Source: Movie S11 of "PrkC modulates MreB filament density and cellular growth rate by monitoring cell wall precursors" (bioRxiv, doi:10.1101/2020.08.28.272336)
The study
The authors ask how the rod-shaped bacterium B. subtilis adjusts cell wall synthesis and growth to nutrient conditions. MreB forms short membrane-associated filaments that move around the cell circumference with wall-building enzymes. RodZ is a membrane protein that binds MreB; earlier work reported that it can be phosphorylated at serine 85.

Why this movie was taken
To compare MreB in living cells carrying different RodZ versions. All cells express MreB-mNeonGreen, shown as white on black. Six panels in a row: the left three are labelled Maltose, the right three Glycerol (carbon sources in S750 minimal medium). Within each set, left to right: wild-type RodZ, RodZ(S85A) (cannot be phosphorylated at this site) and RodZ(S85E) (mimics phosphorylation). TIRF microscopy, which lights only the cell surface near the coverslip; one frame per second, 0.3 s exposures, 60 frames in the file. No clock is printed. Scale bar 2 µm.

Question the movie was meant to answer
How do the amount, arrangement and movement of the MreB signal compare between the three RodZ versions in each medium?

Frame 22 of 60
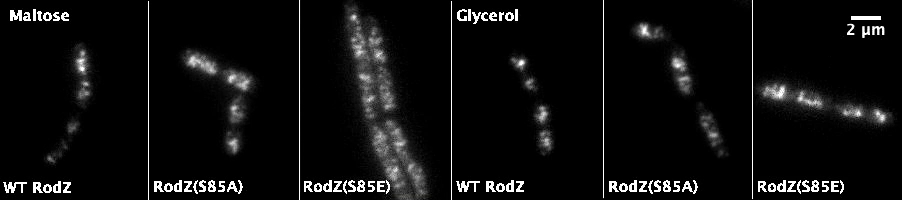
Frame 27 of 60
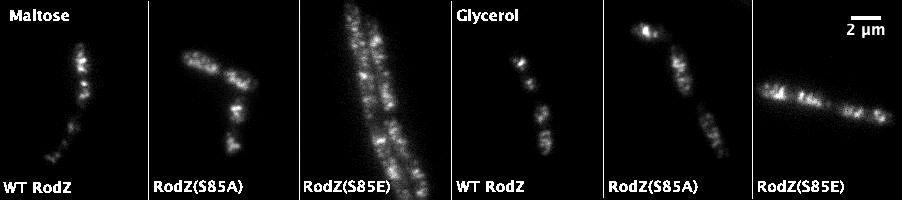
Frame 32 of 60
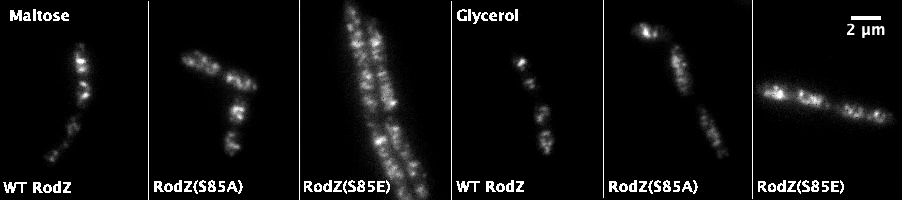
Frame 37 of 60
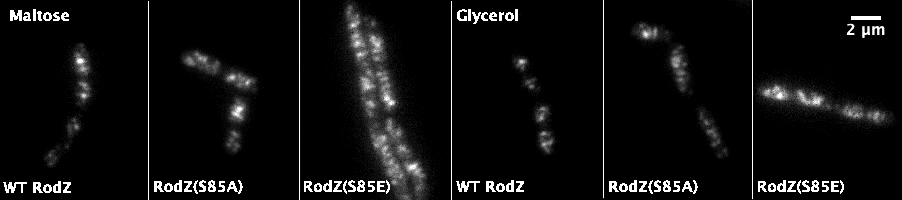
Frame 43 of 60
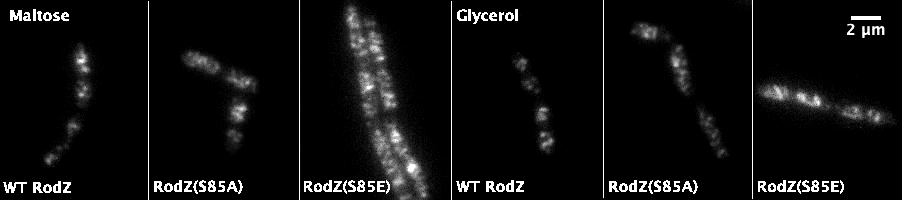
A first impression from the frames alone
Two MreB foci meet head-on, then stay together longer than simple passing predicts. In the frames, two foci come in from opposite cell edges and form a bright transverse band by about frame 26. The band stays compact until about frame 33, then broadens and divides by frames 36-39. From arithmetic, two filaments passing at about 50 nm/s each would change their relative position by about 0.7 µm in seven seconds, most of the visible cell width, so an unhindered pass should have opened the band sooner. My inference is that the filaments, or the synthesis complexes driving them, paused or hindered each other on meeting, or that long filaments overlapped. Opposite directions are known for MreB. What happens when two filaments meet is not explained by the background.

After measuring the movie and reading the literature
Two meeting MreB patches: no excess dwell shown
In the one encounter examined, two patches of the bacterial cell-wall organiser MreB meet head-on and merge into one bright band for about seven to eight seconds, roughly what optical blur predicts for two patches that keep moving, so a pause or mutual hindrance is not shown.

MreB filaments travel around the cell in both directions, so opposed filaments must often meet under the narrow strip that TIRF sees. The question was whether one such meeting, in an S85E cell on maltose, lasts longer than passing allows. One event was measured, so what follows is about that event.

The decisive test, labelling that keeps the two filaments apart through the merge, cannot be run here. A substitute, fitting passing and turn-back with equal freedom, came out against passing: turn-back has 6-8% lower SSE. Simulations did not settle it. Whether the filaments pass or turn back is therefore open; I favour passing from the continuous tracks.

The meeting is real. Foci enter from both edges by frames 24-25, a bright band stands at frames 26-33, and foci leave towards both edges by frames 35-37. Drift and repeated frames do not explain it.

The band is neither compact nor still. It is about 590 nm long at its brightest. Its tilt increases, and its two axial sides slide in opposite directions, little at frames 27-29 and clearly from frame 30. Kymographs on either side form an X. Straight fits give about 50 and 60 nm/s, and allowing a change of speed gives no slowing in the middle. The same fit recovered near-zero speed on simulated five-second pauses. Shorter pauses were not tested.

The expected dwell was underestimated, because foci are blurred together while approaching as well as leaving. With the fitted focus length the merge should last about 7 s, as seen. That length comes from the same frames, so the match is partly circular; with 300 nm foci it would be about 5.4 s. An excess of a second or two is thus neither shown nor excluded. At the paper's mean maltose speed, the merge would last longer.

In TIRF-SIM of wild type on maltose, one opposed pair meets near frames 22-24. The right-to-left filament keeps about 25 nm/s before and after; its partner fades in the central rows at the meeting, so its fate is unclear.

The source paper does not discuss encounters in the text, supplement, or Figs 1, 4 and S1. Middlemiss and colleagues (PMC11208587) considered collisions as a cause of reversal and argued against it. Filament and focus sizes in PMC6355991 fit a blur-limited merge. What is left is an ordinary opposed encounter with no demonstrated excess dwell; cause and mechanism are untested.

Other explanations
1. Approach then reversal (turn-back), about 17%. For: lower SSE than passing in both model sets. Against: each focus must return on a track stepped sideways (about 60-120 nm per-frame; up to about 2 px), whereas passing gives continuous tilted tracks. In simulations the real SSE difference (-43,000) lies between the passing range (+8,000 to +37,000) and the turn-back range (-76,000 to -119,000), so neither model fits.
2. Pause or mutual hindrance (first reader), about 8% for a pause near five seconds; shorter pauses or slowing of a second or two were not tested. Against: the band's two sides slide apart from about frame 30, while simulated pauses stay near zero until frame 34; the pause model has 6.6% higher SSE than straight passing despite two more parameters. For: the sides' difference is nearly flat at frames 27-29, and in the first fit version a stationary extended pair was only 1-2% worse in rms.
3. A third, stationary filament or new assembly, about 5%. Against: the band's sides move. Not separately modelled.
4. Drift, focus, repeated frames: drift under 0.5 px, no two successive frames identical. The slow panel dimming and recovery does not follow the event.

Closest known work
PMC11208587 (opened; Middlemiss 2024), nearest: single B. subtilis MreB filaments are motile 81% of the time, often pause (median 27 s) and reverse. It discusses collisions between two elongasomes as a cause of reversal and argues against it because isolated filaments also reverse, citing Domínguez-Escobar 2011 and Olshausen 2013 (not opened). Same: bidirectional motion, collision idea. Differs: no two-filament dwell time in the passages read. Nothing is left as new here beyond one undecided encounter.
PMC6355991 (opened; Billaudeau 2019): MreB filaments of mean 172 nm, foci near 300 nm by conventional optics, speed independent of length; bears on how long merged foci stay unresolved.
PMC5854468 (opened, word search) and PMC6504236 (opened, word search): orientation and translocation; no collision result found.
PMC5467245: seen in search only.

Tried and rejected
Per-frame two-spot fits from frame 36 on were unstable (negative amplitudes). Pass, pause and turn-back comparison did not separate pass from turn-back, even with simulations (5 per model; equal freedom). Automated line search in SM1 locked on to near-stationary signal for the left-to-right filament, and for some right-to-left rows, so only the row -13 right-to-left lines and the peak list are quoted. S85E/glycerol kymographs missed the cell axis and were discarded. Other crossings in the S85E chains were seen by eye, not measured.

